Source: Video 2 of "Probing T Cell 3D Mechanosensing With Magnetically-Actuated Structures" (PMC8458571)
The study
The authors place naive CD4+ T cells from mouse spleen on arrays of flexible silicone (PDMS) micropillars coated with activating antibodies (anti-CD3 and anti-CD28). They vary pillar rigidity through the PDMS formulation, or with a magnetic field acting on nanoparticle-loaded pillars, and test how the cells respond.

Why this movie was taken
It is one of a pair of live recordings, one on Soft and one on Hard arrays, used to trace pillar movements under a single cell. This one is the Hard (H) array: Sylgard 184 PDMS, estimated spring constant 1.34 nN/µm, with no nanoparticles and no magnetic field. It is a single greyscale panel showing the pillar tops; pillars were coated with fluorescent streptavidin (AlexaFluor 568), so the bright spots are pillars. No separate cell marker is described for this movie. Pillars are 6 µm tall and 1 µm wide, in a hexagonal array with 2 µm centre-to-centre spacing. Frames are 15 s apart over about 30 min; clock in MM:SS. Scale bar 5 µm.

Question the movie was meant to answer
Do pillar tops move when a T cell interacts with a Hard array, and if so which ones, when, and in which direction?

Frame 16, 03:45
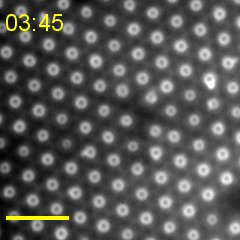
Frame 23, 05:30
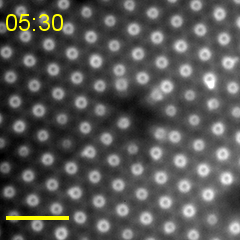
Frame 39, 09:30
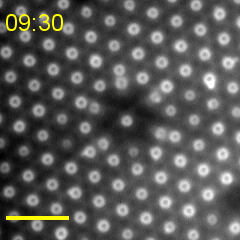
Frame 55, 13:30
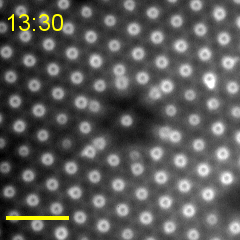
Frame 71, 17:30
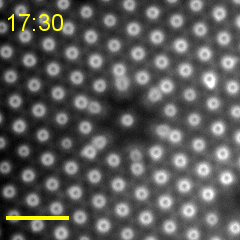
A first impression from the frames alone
A naive T-cell site on Hard pillars shows sustained outward splay instead of a centripetal pull. Seen: neighbours of one site bend outward from about 02:30. All six are splayed by 09:30, and they reach about 1.4-1.6 µm by 25:30-26:30. They never move inward past rest in 30 min. Haze from the tilted tops points back toward the gap, which fits real bending of anchored posts and not stage or image shift. Established: T cells on activating pillars are usually described as pulling toward the cell centre. Inference: the cell probably wedges its body or actin-rich protrusions between the posts, making a near-isotropic push. The cell is unlabelled, so pulling from outside is not formally excluded.

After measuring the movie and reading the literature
T cell pushes stiff pillars outward, as reported
In this one movie all six stiff pillars around one site are bent outward, by up to about 1.5 µm, and stay out to the end; the source paper already describes this push and shows labelled cells sitting between such pillars.

Untested in this movie: the cell is unlabelled, and no inhibitor was used. What pushes is therefore taken from other cells in the paper. What is seen is one site, in the only Hard movie, with 6 of 6 surrounding pillars bending outward.

They start between 02:00 and 04:15, are out by 0.5-0.9 µm at 09:30 and by 1.37-1.58 µm at 26:30, and still stand about 1.0-1.2 µm out at the end. None moves inward past rest beyond noise. Drift is at most 0.03 µm, the lattice confirms the scale bar, and a second method agrees at 09:30 and 13:30. In the Soft movie, also one cell, pillars move mainly inward, though two lean out by 0.1-0.24 µm. The measurement therefore detects inward pulling when it is there.

The reading, a cell wedged between posts and pushing, is the authors' own. Their text cites this movie for cells that embed and push pillars towards the cell edge. Figure 2A shows labelled cells filling such a ring around a lone pillar, down to the floor. Figure 2C shows mostly outward means on Hard arrays, with a few inward ones, and a few outward on Soft; stiffness shifts the balance and does not fix the sign. Figure 3C shows Arp2/3 inhibition nearly removing the deflection and ROCK inhibition reducing it slightly. Because Arp2/3 inhibition also stops entry, pushing by actin and passive wedging after entry remain unseparated.

Two results went against me. I first read a pause at 0.8-0.97 µm as contact with the next pillars; but second-ring pillars off the axes move out late by as much as those in line, so contact is not shown. And Figure 2B, said to come from this movie, peaks near 0.44 µm, about a third of my values. Loss of tracking when rings merge would explain it; I could not test that.

One detail goes beyond the paper. At 26:45 the enclosed pillar flips aside and 6 of 6 neighbours step back by 0.16-0.28 µm in one frame. A fit-free edge measure repeats this on all six rays (the SW ray less cleanly), while the far field stays ordinary. It is one event in one cell; cause and order are unknown.

The usual T-cell result on pillars is a centripetal pull, and outward pushing is known in confined dendritic cells. The finding as handed over is real, correctly read, and already in the source paper (all three figures opened).

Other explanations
- Drift, focus or display artefact: about 1%. For: none found. Against: drift at most 0.03 µm, off-axis second ring still to about 17 min, six vectors in six directions. 
- Cells outside pulling each pillar: about 2%. Against: six coordinated pullers needed; dark area is inside; labelled cells sit inside the ring. Not excluded in this movie alone. 
- One cell spread over the tops, pulling tips outward by edge traction: about 3%. Against: Fig. 2A depth and Fig. 2E penetration. 
- Passive wedging by cell body or nucleus after actin-driven entry: about 30% as the main direct pusher. For: large smooth expansion and the small ROCK effect; CK-666 does not separate it. Against: no direct evidence. 
- Tracker error from merged rings: does not explain sign or rough size. 
- Tips sticking to neighbours holding them out late: possible contribution; the recoil shows they are not locked, but they stay at 0.94 µm or more.

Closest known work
- PMC8458571 (source; opened): nearest, and the same movie, claim and mechanism. Left over: larger size than plotted, and the one-frame joint recoil in one cell. 
- PMC4753286 (review; passages opened): reports Bashour et al., essentially centripetal forces of T cells on antibody-coated pillars; opposite sign. 
- PMC9184626 (passages opened): CTLs on 0.7 µm wide, 6 µm tall, 2 µm spaced pillars; the passages read report force, not an outward ring. 
- PMC12307229 (passages opened): a central actin pool pushes outward in confined dendritic cells under agarose; same kind of push, different cell and no receptor-activating posts. 
- PMC12889812 (not opened; search extract only): neutrophil expansile forces through Cdc42/WASP actin in zebrafish.

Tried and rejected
Drift, splicing and saturation rejected. Stage or focus jump at the recoil rejected. Merged-ring error tested on synthetic data. Withdrawn: contact with the second ring, because off-axis pillars move as much. Discarded: static-pillar maxima near 1 µm in a check, taken as a bad fit at the patch edge without a separate test. A first pass on S1 had a wrong cell centre and a poor lattice (0.25 µm); redone with residual 0.03-0.05 µm. My first version overstated S1 as four pillars at 0.6-1.05 µm; corrected. Nine literature searches were made; only the source paper matched T cells embedding among pillars. Haze direction was judged by eye only.

